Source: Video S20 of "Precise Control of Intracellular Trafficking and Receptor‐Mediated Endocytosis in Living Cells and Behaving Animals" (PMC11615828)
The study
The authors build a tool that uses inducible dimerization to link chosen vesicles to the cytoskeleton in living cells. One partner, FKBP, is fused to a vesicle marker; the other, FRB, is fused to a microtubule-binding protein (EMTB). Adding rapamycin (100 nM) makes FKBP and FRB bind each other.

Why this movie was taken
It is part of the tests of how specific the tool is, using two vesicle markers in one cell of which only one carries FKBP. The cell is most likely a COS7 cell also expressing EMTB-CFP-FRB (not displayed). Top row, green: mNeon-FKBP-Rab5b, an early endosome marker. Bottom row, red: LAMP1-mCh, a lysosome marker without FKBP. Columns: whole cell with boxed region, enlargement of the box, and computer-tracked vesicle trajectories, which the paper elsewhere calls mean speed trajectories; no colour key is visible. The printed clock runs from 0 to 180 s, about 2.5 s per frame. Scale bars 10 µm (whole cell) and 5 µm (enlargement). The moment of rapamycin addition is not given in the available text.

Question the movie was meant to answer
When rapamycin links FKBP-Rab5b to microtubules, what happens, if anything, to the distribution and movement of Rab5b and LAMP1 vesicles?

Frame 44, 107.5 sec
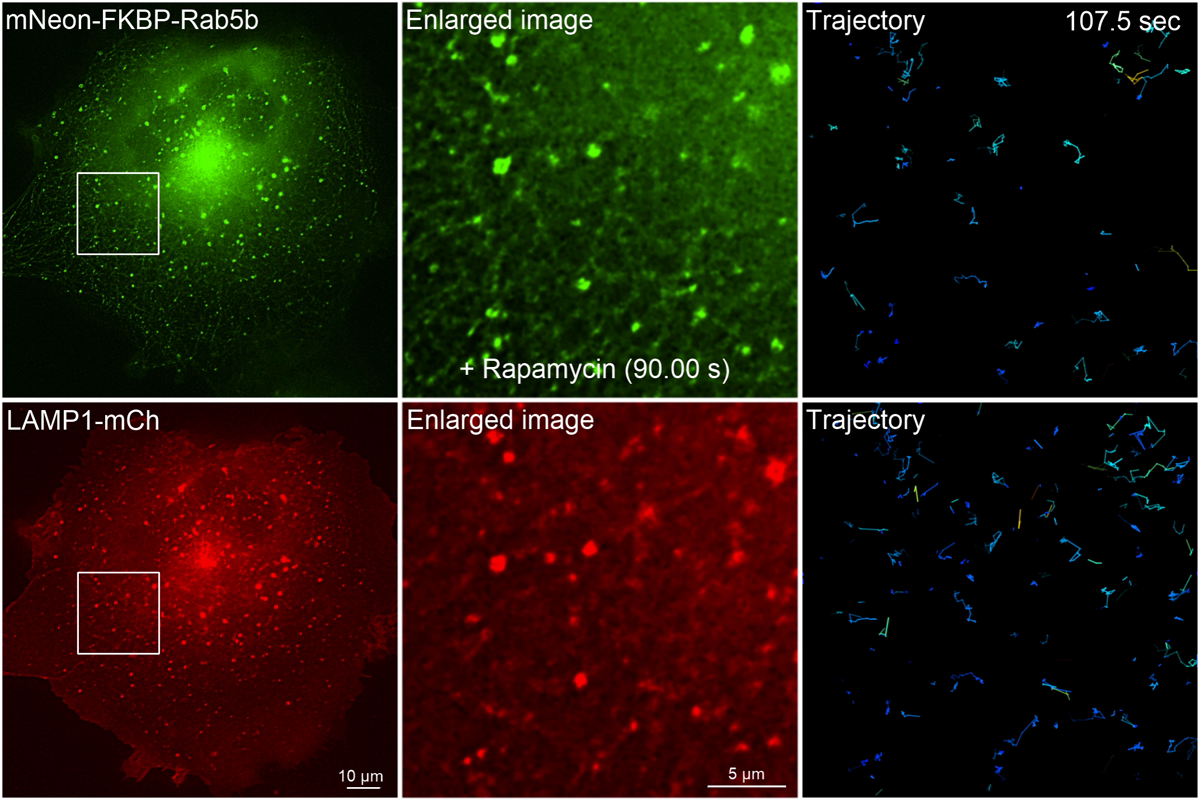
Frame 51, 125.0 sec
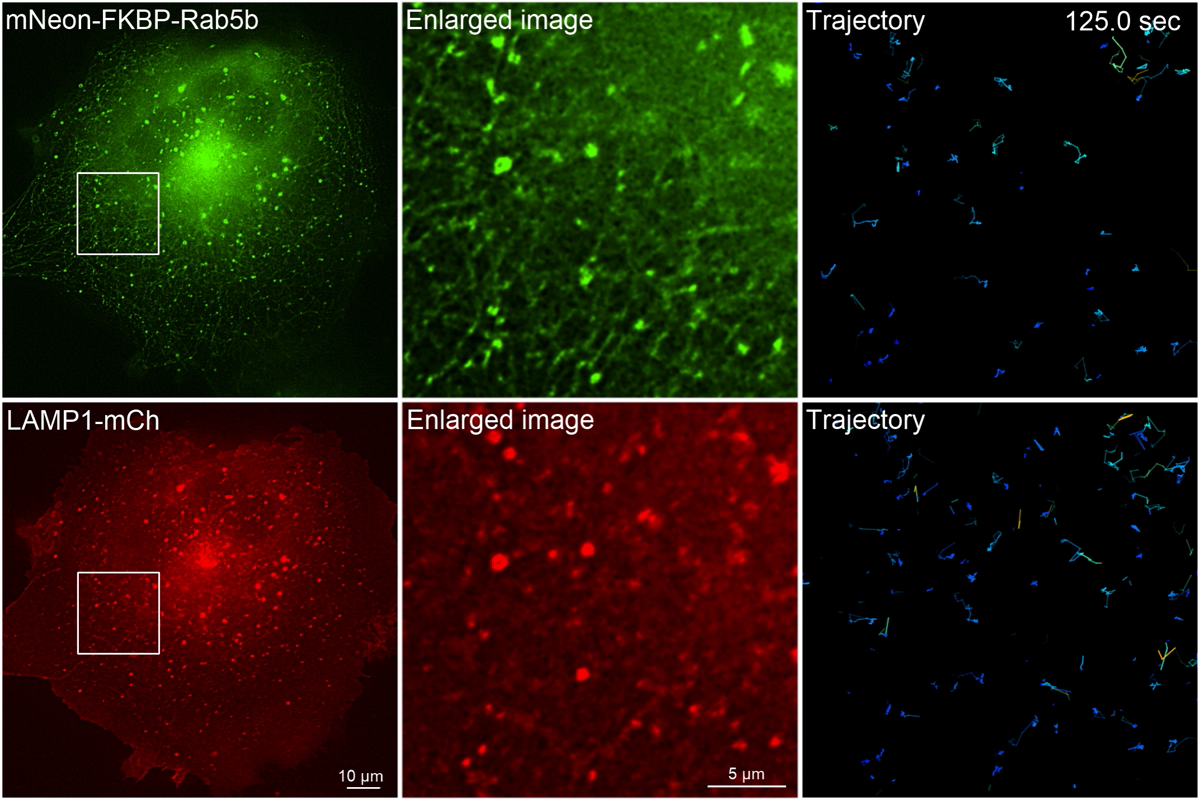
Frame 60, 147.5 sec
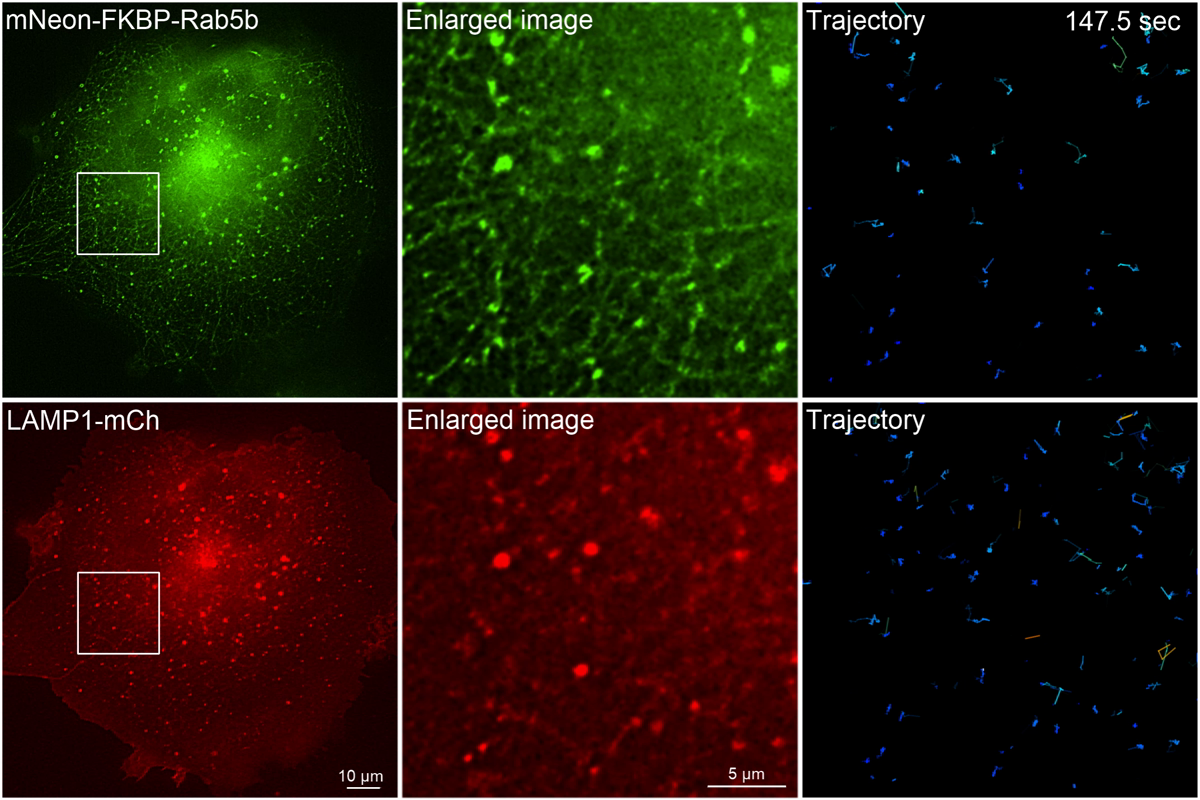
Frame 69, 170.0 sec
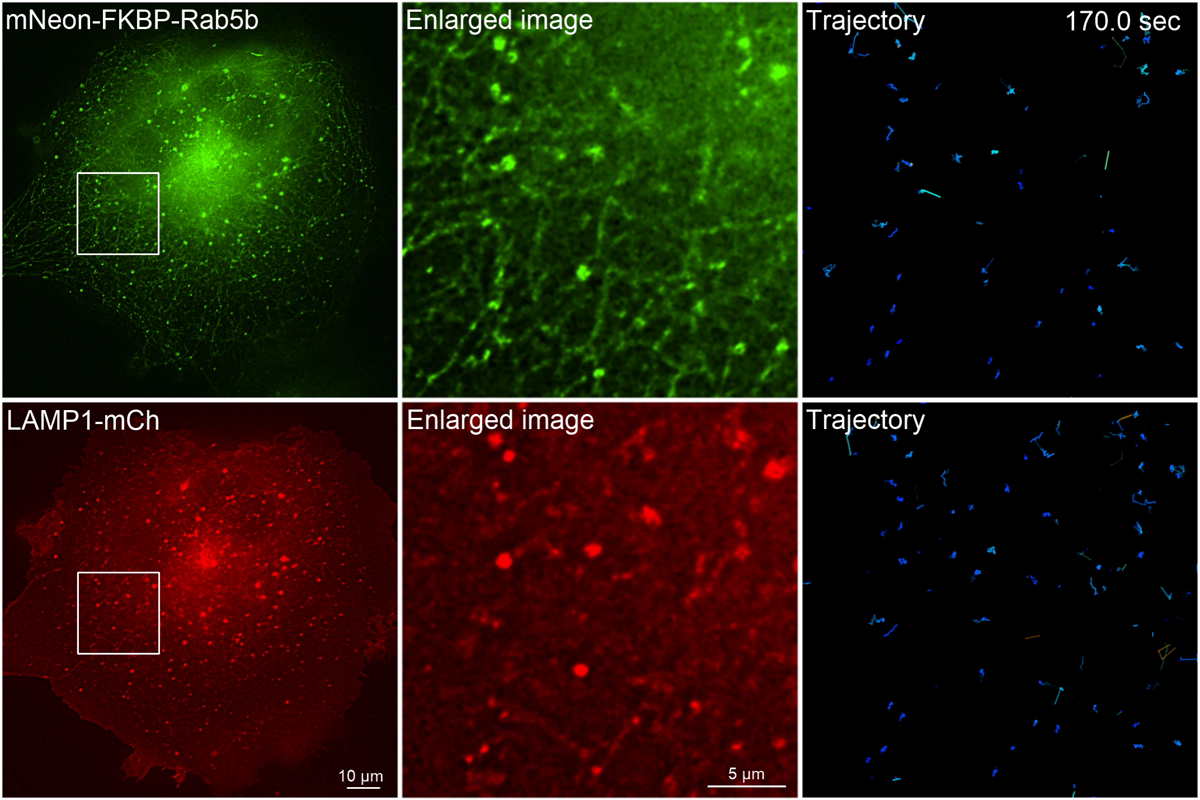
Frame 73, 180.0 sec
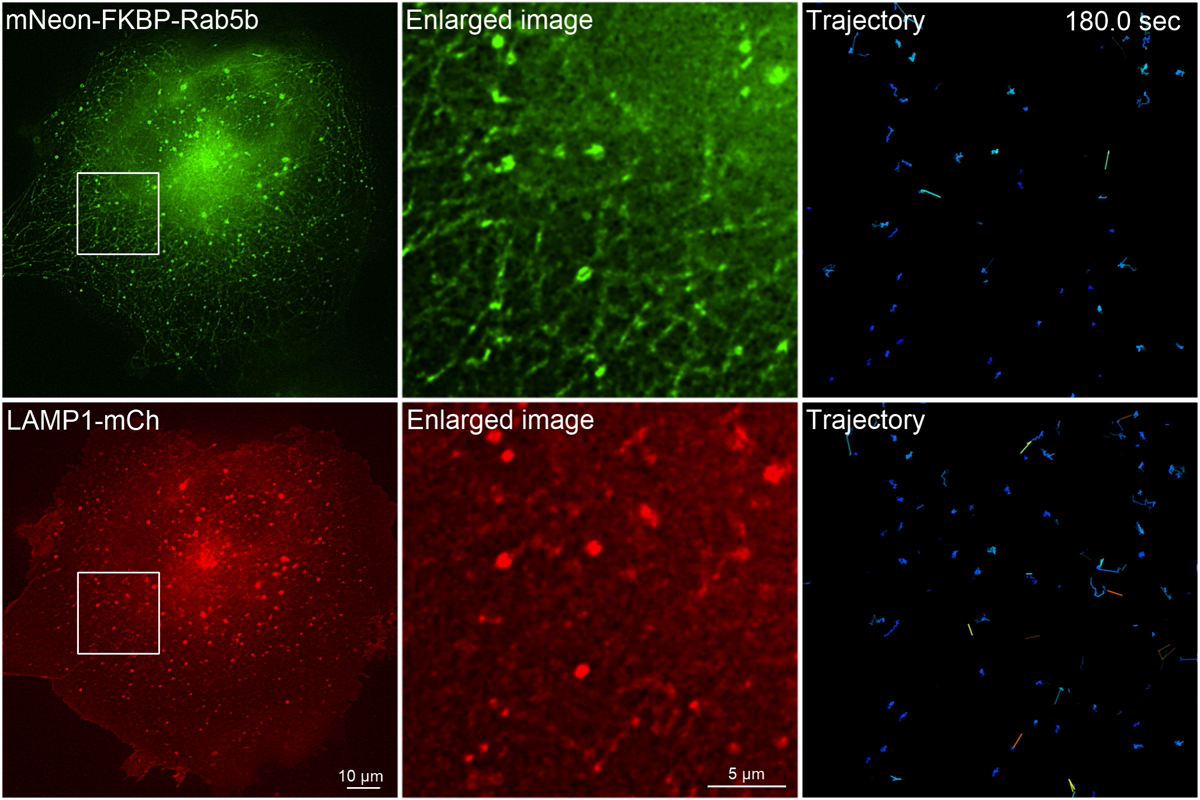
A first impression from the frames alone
A soluble Rab5b pool seems to be captured on microtubules within tens of seconds, while the perinuclear pool dims. Seen: faint beaded Rab5b filaments by about 100 s become a crossing network by 125 s, then level off. Gaps darken, and the brightest perinuclear signal falls by about 15% after rapamycin against about 2% before it (notes). Established: Rab5 cycles between membrane and a GDI-bound cytosolic form. Inference: the lattice may act as a sink for cycling Rab5b, so the tool could perturb Rab5 supply as well as vesicle position. Rab5b on the lattice might also carry effectors to microtubules. Saturation of the perinuclear signal limits the size estimate.

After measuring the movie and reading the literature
Diffuse Rab5b also sticks to microtubules
When a drug links Rab5b to microtubules, a Rab5b-labelled filament network appears within tens of seconds in all three cells that could be checked, which suggests that the tool catches diffuse Rab5b as well as endosomes; whether this starves endosomes of Rab5b is untested.

Rab GTPases are not fixed parts of a vesicle. Rab5 cycles between endosomes and cytosol, so a dimeriser on Rab5b could grip both. This movie supports that for the filament network, but not for everything the first reader drew from it.

What failed comes first. In this cell the gaps between filaments do not darken once noise is controlled: 1.02 of the pre-drug trend. The perinuclear fall is 16% in a mostly unsaturated ring, but LAMP1 in the same pixels falls 7%, and the core itself is 95% saturated. LAMP1 stays sharp, so simple defocus does not explain its dimming. Twenty-six tracked endosomes show no clear Rab5b-specific loss (0.87 versus 0.90 for LAMP1). Drainage of endosomes is therefore not shown.

The network is real. Before rapamycin the background is smooth; within about 20 s crossing beaded filaments appear. Filament signal rises 1.45-fold with a half-time near 10 s, while LAMP1 is unchanged. A network appears in 3 of 3 Rab5b cells: this one, Video 19 (1.8-fold) and Video 4. Gaps fall in the other two, to 0.56 and 0.78 of trend, against 0.91-1.12 in measurable panels of other markers. Two LAMP1-FKBP cells, one PCM1F2 cell and the three Video 5 controls lack it. Free mNeon-FKBP behaves like Rab5b. There is no film of Rab5b with vehicle.

The captured pool is inferred. It may be soluble Rab5b, enlarged by overexpression. It may partly be nanovesicles, which look cytosolic and carry several Rabs, with Rab5c borderline; Rab11a and Rab37 also gain filaments slowly. Transmembrane TGN38 gains short streaks, so filament signal alone does not prove a soluble source.

The paper reports capture of free mNeon-FKBP but treats Rab5b only as endosomes. Figure S17a nevertheless displays Rab5b on microtubules, without comment. The same figure uses the CTxB block as evidence of endosome immobilisation; its free-FKBP control does not test loss of free Rab5. Figure S16, where FKBP-negative vesicles keep their speed, argues against a broad side effect on motility. The principle was foreseen: knocksideways authors named Rab GTPases as suitable targets, and Rab5's exchangeable fraction is about 80%.

Verdict: network confirmed in three cells, source pool likely but inferred, functional sink untested. A new case of a known kind. Non-prenylated Rab5b, a vehicle control and an endosomal effector probe, imaged without saturation, would settle it.

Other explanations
1. Sub-resolution vesicles carrying Rab5b, captured whole, about 25-30%. For: beaded filaments; nanovesicles look cytosolic, and their capture carries Rab11a and Rab37 (clear) and Rab5c (borderline); here Rab11a and Rab37 also gain filament signal slowly (x1.59, x1.17) without gap loss (1.12, 0.97). Against: fast filling and likeness to free FKBP. May coexist with soluble capture. 
2. Endosomes tubulating or stretching along microtubules, about 10% as main cause. For: transmembrane TGN38 gains short streaks (x1.50), so filament signal alone does not prove a soluble pool; no gap loss in this cell. Against: TGN38 streaks are sparse, Rab5b is a continuous network, and gaps drain in Videos 4 and 19. 
3. Focus, bleaching or cell-shape change: under 3% for the network, because LAMP1 does not show it; likely for part of the perinuclear fall, since LAMP1 dims at the same time. Simple defocus is not supported: LAMP1 sharpness does not drop (0.0089 before, 0.0090-0.0100 after). Cause unresolved. 
4. Display scaling or sharpening: under 3% for the network; it prevents absolute amounts and affects gap values.

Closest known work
Nearest opened: the source, PMC11615828 - the same capture with FKBP alone (Fig S3), and an unremarked image of Rab5b on microtubules (Fig S17a). Left as new: naming and timing the Rab5b capture, and showing that it comes with gap loss in 2 of 3 cells. 
PMC2845799 (opened): knocksideways; adaptors rerouted to mitochondria within seconds, and the authors name Rab GTPases among suitable targets; differs in protein and surface. 
PMC7039206 (opened): rapamycin capture of TPD54 nanovesicles carries some Rabs; the main rival. 
PMC8106955 (opened): endosomal Rab5 is 78-80% exchangeable by FRAP; no capture. 
PMC6639074 (listing only): Rab GTPases placed on mitochondria to label effectors. 
PMC13692045 (listing only): biotin trap with microtubule-directed redistribution. 
No paper found measuring inducible capture of free Rab5 on microtubules; the search covers PMC titles and abstracts only.

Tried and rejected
Gap darkening from unsmoothed percentiles: reported first, then withdrawn for this movie after smoothing and detrending. Saturated perinuclear core: replaced by a mostly unsaturated ring with LAMP1 reference. Endosome tracking: no clear Rab5b-specific loss, sensitivity limited by saturation; in Video 19, 23 tracks gave Rab5b 0.91 and Rab7a 0.84, also not Rab5b-specific. Perinuclear in Video 19: Rab5b 88.8->80.1, Rab7a 187.4->170.9, not specific. Correlating new green with EMTB in Video 4: uninformative, cyan contaminates green. Ridge score in Video 4 Rab5b (x1.14, no more than Pex x1.15) understates a network plain by eye, because bright filaments enter the puncta mask; its 95th percentile rises to 1.78 of trend against 0.88 for Pex. Defocus: not supported by LAMP1 sharpness.

